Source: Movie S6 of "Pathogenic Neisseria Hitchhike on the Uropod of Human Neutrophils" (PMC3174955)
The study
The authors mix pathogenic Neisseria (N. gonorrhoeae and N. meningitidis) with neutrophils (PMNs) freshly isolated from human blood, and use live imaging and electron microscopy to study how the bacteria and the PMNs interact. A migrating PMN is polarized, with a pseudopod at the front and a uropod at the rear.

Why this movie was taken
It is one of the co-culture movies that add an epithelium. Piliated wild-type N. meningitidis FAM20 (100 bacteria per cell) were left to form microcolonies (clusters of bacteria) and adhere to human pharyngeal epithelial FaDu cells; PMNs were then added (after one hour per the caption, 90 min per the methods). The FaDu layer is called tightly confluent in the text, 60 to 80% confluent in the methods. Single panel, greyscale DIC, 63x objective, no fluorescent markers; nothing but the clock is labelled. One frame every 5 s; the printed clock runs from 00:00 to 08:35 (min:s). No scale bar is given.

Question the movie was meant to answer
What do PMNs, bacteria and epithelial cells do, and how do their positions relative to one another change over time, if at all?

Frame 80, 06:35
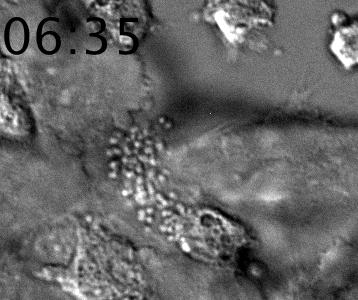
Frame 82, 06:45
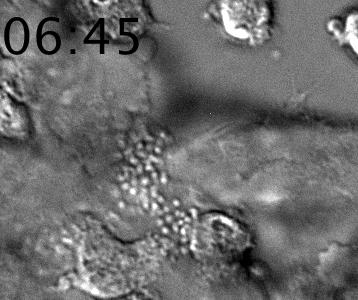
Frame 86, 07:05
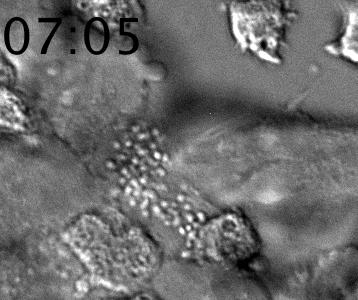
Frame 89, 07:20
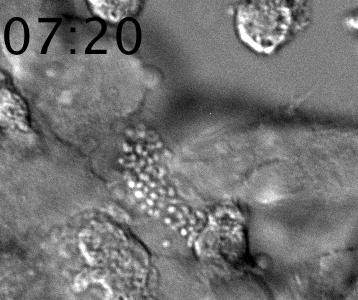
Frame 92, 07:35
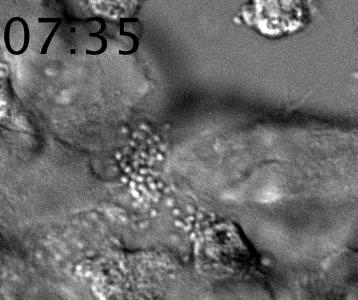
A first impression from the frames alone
Colony stretches, thins to a visible gap and then bridges again. The colony becomes a long band with a waist that nearly parts at 07:35, refills by 07:45, opens at 07:55-08:00 and is bridged by a broad column by 08:35, while the fan on the PMN shrinks. Both ends hold better than the middle, as expected if bacterium-bacterium links are weaker or more dynamic than the anchorages. Rejoining within tens of seconds is too fast for growth and fits elastic recoil, pilus retraction or surviving fine tethers. Focus contributes.

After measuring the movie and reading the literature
A pulled bacterial cluster nearly parts, then re-bridges
In one movie, a cluster of meningococci lying between epithelial cells and a crawling neutrophil thinned until, for six frames (about 25 seconds), its visible chain of bacteria was broken, and five seconds later a column of bacteria filled the gap, though bacteria out of focus may have joined the halves all along.

The test that would settle this, depth imaging or following cocci across the gap, cannot be run here. What follows is one visible gap and one visible closure in one colony.

A colony of piliated meningococci is strung between an epithelial junction and a neutrophil. I asked, in each frame, how long a jump between cocci is needed to cross from one end to the other. For six frames (96-101, 07:55-08:20) it is 16-21 px; in 27 others it is 9.5-16 px. Cocci lie about 8.5 px apart, so the gap is about two spacings wide and holds one or two sharp, isolated cocci. One 5 s frame later the jump is 13.5 px and waist cocci rise from 4 to 7. The earlier near-break at 07:35 is not supported (13.5 px), and the final bridge is already thinning.

The neutrophil's far rim does not move between 101 and 102 (136.1 px in both), so closure is not simply the cell backing up. Whole-field focus does not step and gap haze is not raised. Against a simple mechanical reading, sharpness at the colony's lower edge drops from 0.73 to 0.59 exactly at closure, and faint peaks partly bridge three gap frames. A local height change therefore remains a strong rival. Colony texture changes too much between frames (correlation 0.39-0.57) to follow cocci.

Of three other movies opened, S5 shows related events: a side clump necks (13-19 px in frames 95-100, 8.5-12 px in the other frames measured) and is drawn back by 107, while focus drifts; a full break later re-bridges across a refocus. S4 shows none in 46 frames viewed; S1 is not testable.

The likeliest account, at even odds, is ordinary pilus-cohered colony mechanics: necking, then recoil, retraction or surviving links. Pili, force and continuity are all unseen, and thinning at the neck does not show that links between bacteria are weaker than the anchorages. Gonococcal colonies are known to pull together within seconds through pili (PMC6224386; model), and FAM20 moves fast enough.

The paper discusses the movie only as transport between epithelial cells, yet Figure 8C at 7 min colours the bacteria as two patches and Figure 9C draws a divided colony. The refill was not found in what I read. What is left as new is small: one possible neck-and-refill under a neutrophil's pull.

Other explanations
1. Waist cocci were present but out of the focal plane (about 40%; can combine with the best explanation). For: single plane; thick colony with blurred bright cocci at its lower edge; lower-edge sharpness falls 0.73 to 0.59 at 101-102; faint peaks in the gap; S5's full break re-bridges across a refocus. Against: no whole-field focus step, no extra haze, and the isolated gap cocci are sharp. The haze test has no positive control for deeply defocused cocci, so it is weak.
2. The PMN moves back and relaxes the band (about 5% alone). Against: rim fixed at 136.1 px in 101 and 102. For: its near side and the fan reshape in 96-102, so it may contribute.
3. Cocci slide along host fibres (about 5%). For: a thin line beside the waist along the epithelial edge. Against: present with gap open and closed.
4. Growth or arrival of free bacteria (<3%): too fast for division; free cocci are seen singly, not as a column.
5. Splice, drift, display (<2%): a check.

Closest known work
Nearest, PMC6224386 (opened, passages): gonococcal microcolonies merge, pulled together within a few seconds by retracting pili, bridge closing over minutes, viscoelastic bulk. Same: bridge formation in seconds. Differs: free gonococcal colonies, no host cell pulling, no prior necking. Left as new: one example of a visible neck gap and refill in a meningococcal colony between epithelium and PMN.
PMC8132470 (opened, passages): model of the same, first bridge closure within seconds.
PMC8316345 (opened, passages): calls meningococcal aggregates viscous; neutrophils internalise and detach adherent bacteria.
PMC2642725 (opened, passages): aggregates without host cells break under modest shear, colonies on host cells at least tenfold more cohesive; bears on the reader's 'weaker links' but under flow.
PMC4449605 (opened, passages): FAM20 movement and filament retraction.
PMC5142622, PMC11813099, PMC4565587: seen in search only, not opened. Eight searches gave no title or opening on neutrophil-drawn necking.

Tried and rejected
Straight-axis gap and strip-energy measures gave false narrow spots at 76, 80-82, 86-88 because the band is curved; replaced by the axis-free bottleneck at five thresholds. The background threshold of a check was inflated by epithelial streaks. Coccus tracking was rejected after the correlation test. An extent measure for S5 flickered and was replaced by the bottleneck. At a fixed 15.5 px cut-off frame 88 and frame 104 also count as split, by 0.5 px or on a slightly different link than a check, so a hard cut-off is not used. The haze test has no positive control and is given little weight.

